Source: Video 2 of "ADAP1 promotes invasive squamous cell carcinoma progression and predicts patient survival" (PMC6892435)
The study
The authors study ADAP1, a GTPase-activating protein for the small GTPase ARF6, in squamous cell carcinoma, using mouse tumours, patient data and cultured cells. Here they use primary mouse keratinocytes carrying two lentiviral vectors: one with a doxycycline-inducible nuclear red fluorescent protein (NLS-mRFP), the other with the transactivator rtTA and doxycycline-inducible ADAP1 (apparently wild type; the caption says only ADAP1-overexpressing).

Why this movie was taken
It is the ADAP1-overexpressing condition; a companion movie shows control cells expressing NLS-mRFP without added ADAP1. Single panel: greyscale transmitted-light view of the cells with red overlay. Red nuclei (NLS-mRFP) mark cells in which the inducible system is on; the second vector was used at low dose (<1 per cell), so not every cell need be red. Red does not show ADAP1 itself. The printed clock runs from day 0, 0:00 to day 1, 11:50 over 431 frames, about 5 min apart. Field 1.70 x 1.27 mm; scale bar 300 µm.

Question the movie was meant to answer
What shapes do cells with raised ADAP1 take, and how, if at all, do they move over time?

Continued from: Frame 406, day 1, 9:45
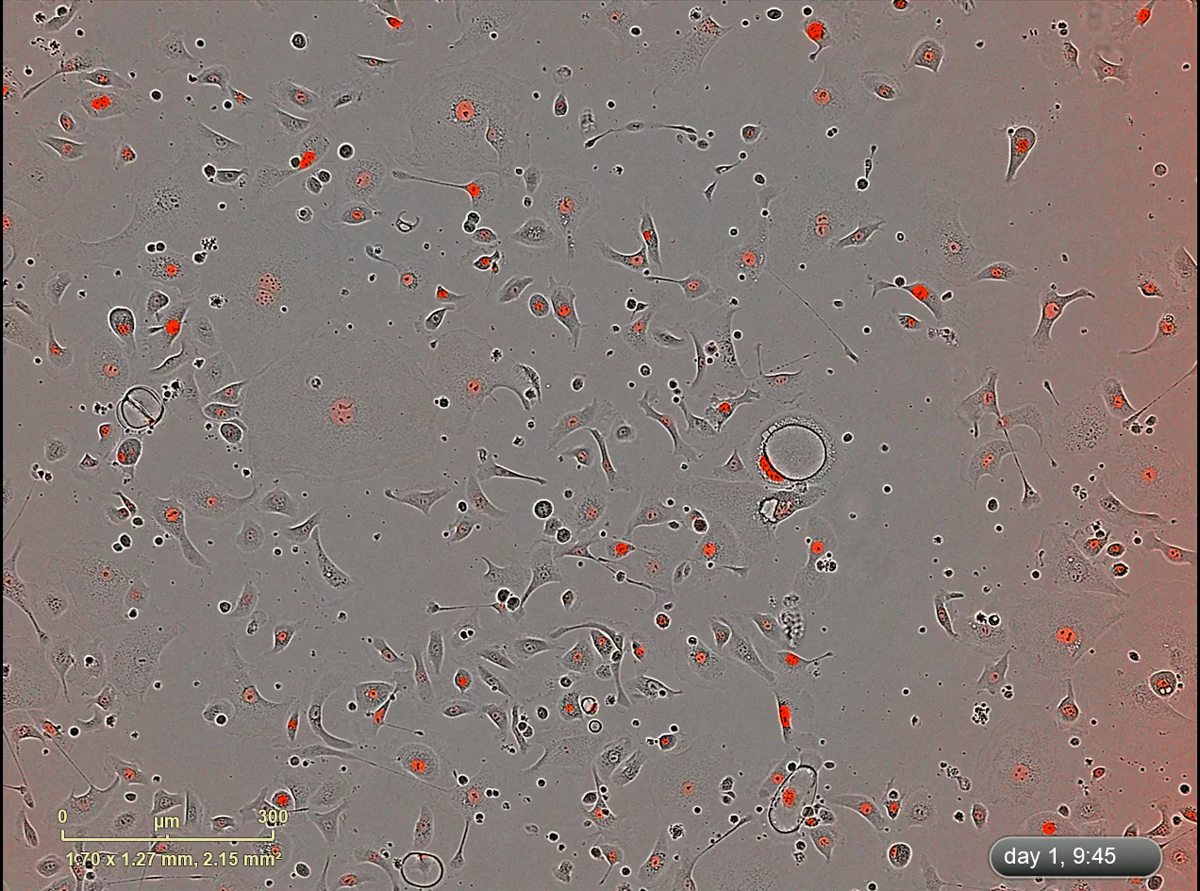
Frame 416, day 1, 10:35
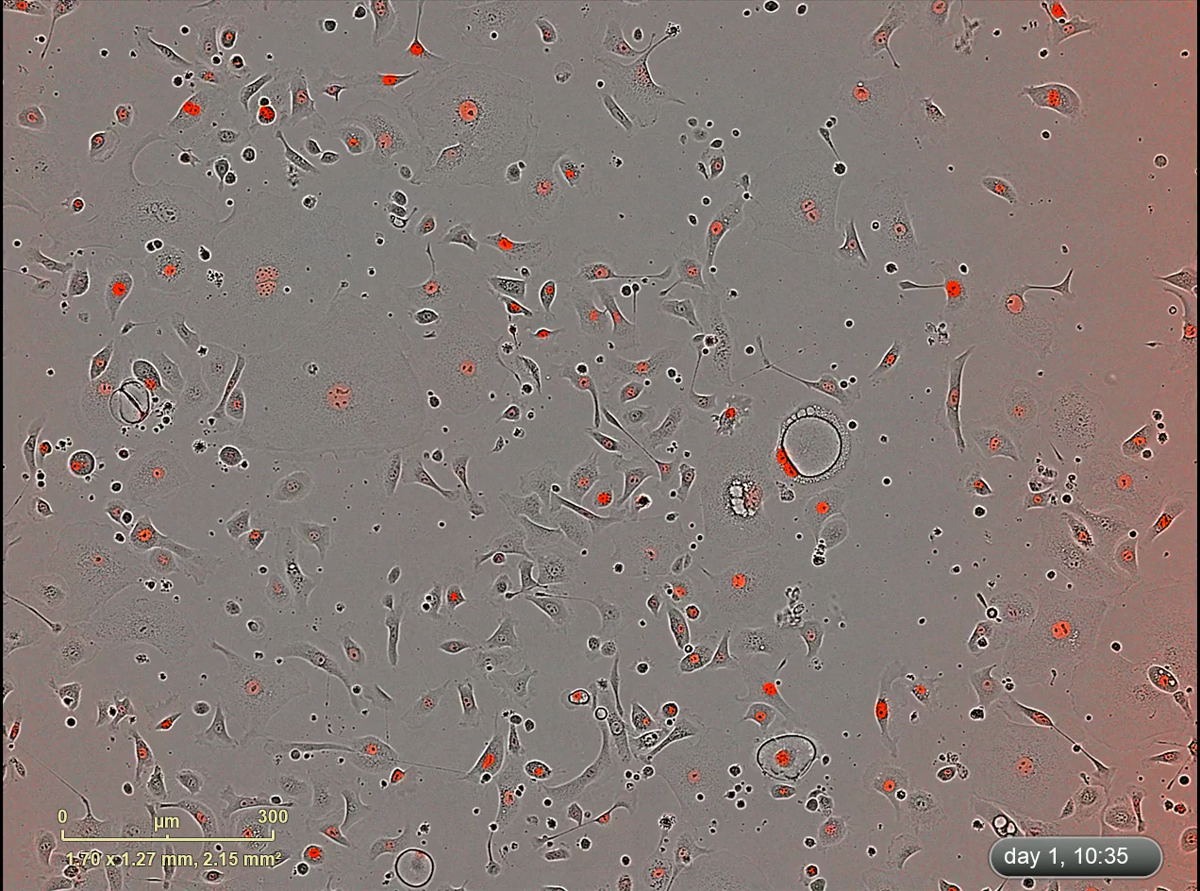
The huge, weakly labelled keratinocyte breaks off its contact with the multilobed cell, so the pair probably formed no strong junction. Its nucleus moves roughly 60 µm away, mostly by 10:10, and its compressed, lopsided body becomes a rounder, spread cell by 10:35, with lamella around most of the nucleus. It has probably traded a dominant front for protrusion in many directions. Its one or two irregular vacuoles become a column of several beside the nucleus, by splitting or by new vacuoles forming, so fusion is not one-way.

The multilobed cell's main vacuole stays about the same width, but smaller ones bead its upper rim more fully, suggesting continued membrane traffic.

Just above this pair, a small cell advances about 75 µm while its rear tip barely shifts, doubling its tail to about 110 µm, again fitting held rear adhesions. A nearby tail of almost 190 µm instead gives the clearest severing so far. Thin but continuous at 10:05, it is broken by 10:15, leaving a short stump near the body and a piece of about 60 µm at the anchored knob, which shrinks onto the knob by 10:25. The rear held longer than the thinned strand could bear. No sheet forms.

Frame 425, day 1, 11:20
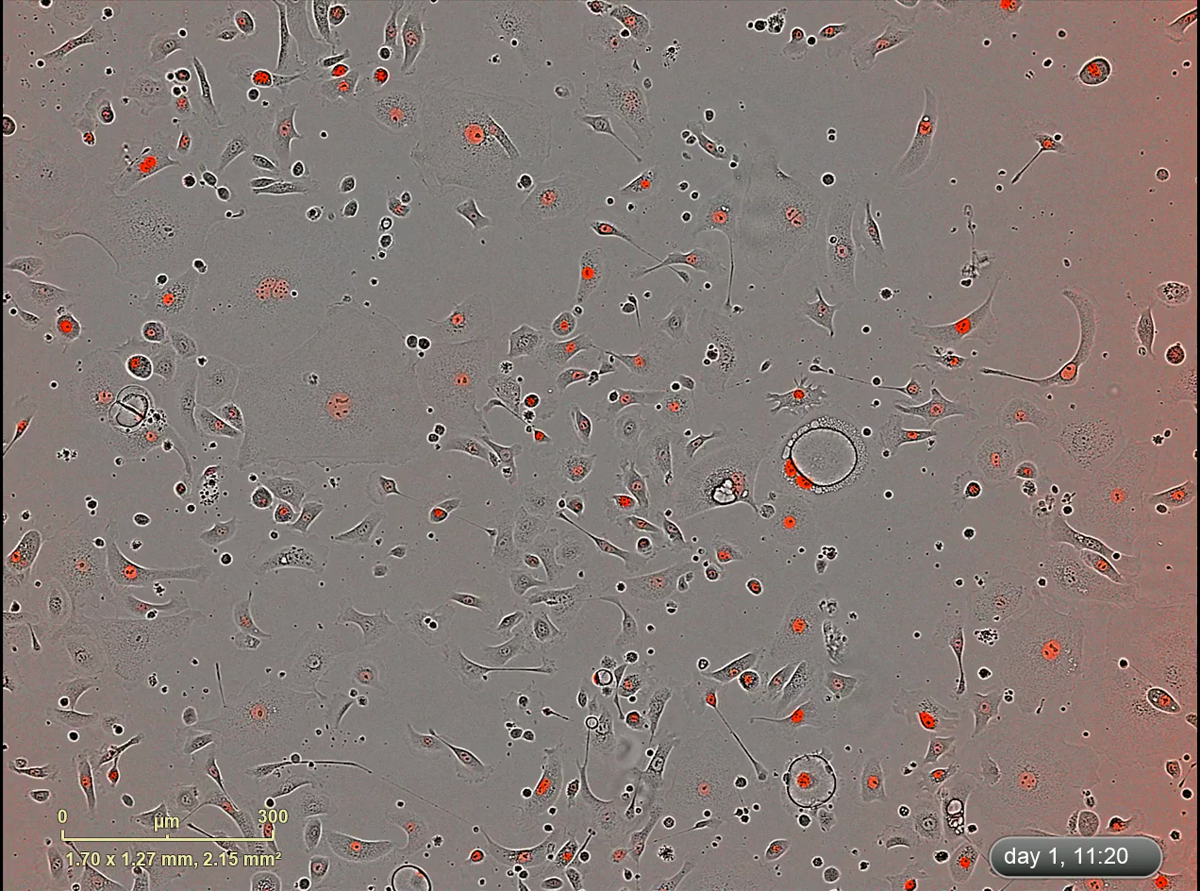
A small keratinocyte above the vacuolated pair, the one noted earlier with a held tail, shows one rear switching from holding to sliding. Its body advances about 120 µm, but now the tail tip follows by roughly 80 µm at a fairly even pace. The forked tail end collapses into a single knob by 10:45, as if one attachment had let go. The distance from nucleus to tip then grows only slightly, from about 130 to 145 µm. Rear adhesions probably yield once tension is high, then keep slipping or turning over while the tail stays taut.

Toward the edge of the field, a labelled cell moves roughly 120 µm and becomes a crescent, convex edge leading, with two long arms trailing.

The huge cell turns from rounded to wedge-shaped, and its column of vacuoles becomes one larger and a few small ones, probably by fusion and some emptying. The multilobed cell's main vacuole barely changes. Cells again crowd at the centre without forming a sheet.

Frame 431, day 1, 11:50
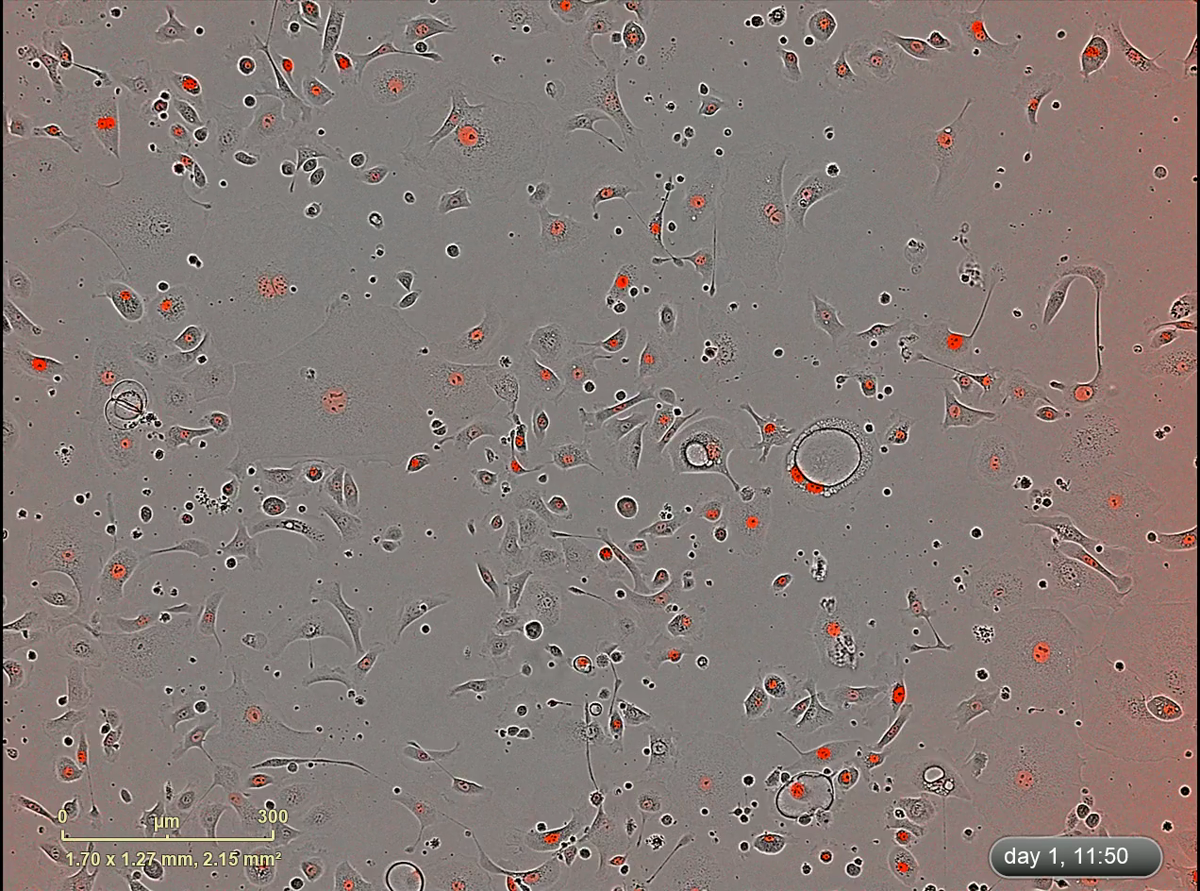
The crescent-shaped keratinocyte near the field edge is pulled into two linked parts. Its arc thins and straightens until, by 11:50, a strand about 120 µm long joins the nucleated body to an anchored, fan-shaped far end. The other long arm persists to 11:45 and is gone five minutes later, implying rapid recoil or severing. My reading of that crescent as migrating steadily with its convex edge leading did not hold: the nucleus shifts only about 40 µm, so opposing adhesions probably share the traction.

The huge, weakly labelled cell moves roughly 50 µm further from the multilobed cell, trailing one tail, and its vacuoles become mostly one large one, again suggesting fusion. The multilobed cell's vacuole is steady. Lower down, the ring-shaped vacuolated cell changes from round to oval but keeps its dark rim, a sign of changing tension or adhesion rather than collapse.

To the end, these cells cycle through tails, crescents and compact forms while migrating singly, and no sheet forms. Only the control can show how much is due to ADAP1.

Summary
These induced keratinocytes migrate singly by coupling front protrusion to intermittent rear release. When adhesions hold while the body advances, cells draw out tails, as between day 0, 8:15 and 9:00. Where anchored corners resist contraction, they form crescents, as between 20:30 and day 1, 0:15. Tails then recoil (day 1, 6:00 to 6:10), sever (10:05 to 10:25) or slide. One small cell holds its rear until about 10:35, then slides it while keeping the tail taut. Other cells stay compact and reach roughly 4 µm/min (2:15 to 3:25), whereas two-ended cells stretch with little displacement (8:30 to 8:55).

Very large, flat cells are present throughout, and some barely move, yet the huge, weakly labelled cell repeatedly alternates between spreading and migrating. It also probably engulfs or fuses with a vesicle-filled neighbour at about 1:20. At least one cell divides (day 0, 16:30), and detected labelled nuclei more than double, though brightening or influx may contribute. Contacts form and loosen without producing a cohesive sheet. Vacuoles grow, merge or disappear in several cells. ARF6-dependent adhesion and membrane recycling could link these behaviours, but the movie measures neither ARF6 nor ADAP1 activity.

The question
The movie clearly describes the induced population: cells take tailed, crescent, compact, two-ended and very flat shapes, often switching within an hour, and many crawl individually with turns and pauses. Day 0, 0:00 shows tails; 9:00, with the preceding frames, shows that one process trails; 20:30 to day 1, 0:15 shows arcs forming and becoming tails; day 1, 8:55 shows two-ended stretching. Long arms persist at 11:50.

Alone, it cannot attribute these behaviours to ADAP1: the first frame is already induced, mRFP does not report ADAP1, and weakly labelled cells also elongate. The companion control helps. There, labelled cells cover less ground (median net speed over 30 minutes about 0.5 µm/min, against 1.1 to 1.4 here) and gather in loose groups. That supports faster, more dispersed migration with ADAP1, although only one field of each is compared. Long tails occur in some control cells too, and the control also forms no sheet, so the lack of a sheet is not an ADAP1 effect here and probably reflects culture conditions.

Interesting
1. The multilobed cell's vacuole expands from about 20 µm at day 0, 18:00 to over 80 µm at the end, displacing its nuclei, while another cell's vacuole shrinks away in about 20 minutes (day 1, 4:50 to 5:15). Uptake, fusion and efflux may be unbalanced. Expansion is certain; its cause is not. Vacuolated cells occur in the control, so ADAP1 is not required. Dextran uptake, endolysosomal markers, PIKfyve activity and catalytically inactive ADAP1 would test this.

2. The multilobed cell never divides visibly, and very large, flat cells persist. Polyploidy, failed cytokinesis, senescence or differentiation are possible. Similar giant, multilobed cells are in the control, so I am fairly confident they belong to the culture. DNA content, EdU, differentiation markers and lineage imaging would separate these.

3. A crawling, vesicle-filled cell loses its outline on the huge cell, and its vesicles become a few vacuoles that later dwindle and refill. Engulfment is likely, fusion possible, hidden overlap less so. Separate membrane labels and lysosomal markers would decide.

4. Held, sliding, recoiling and severing rears occur in one population, and one cell changes from holding to sliding. Adhesion turnover and tension may set the mode. Paxillin and membrane imaging, myosin inhibition and control comparisons would test this.

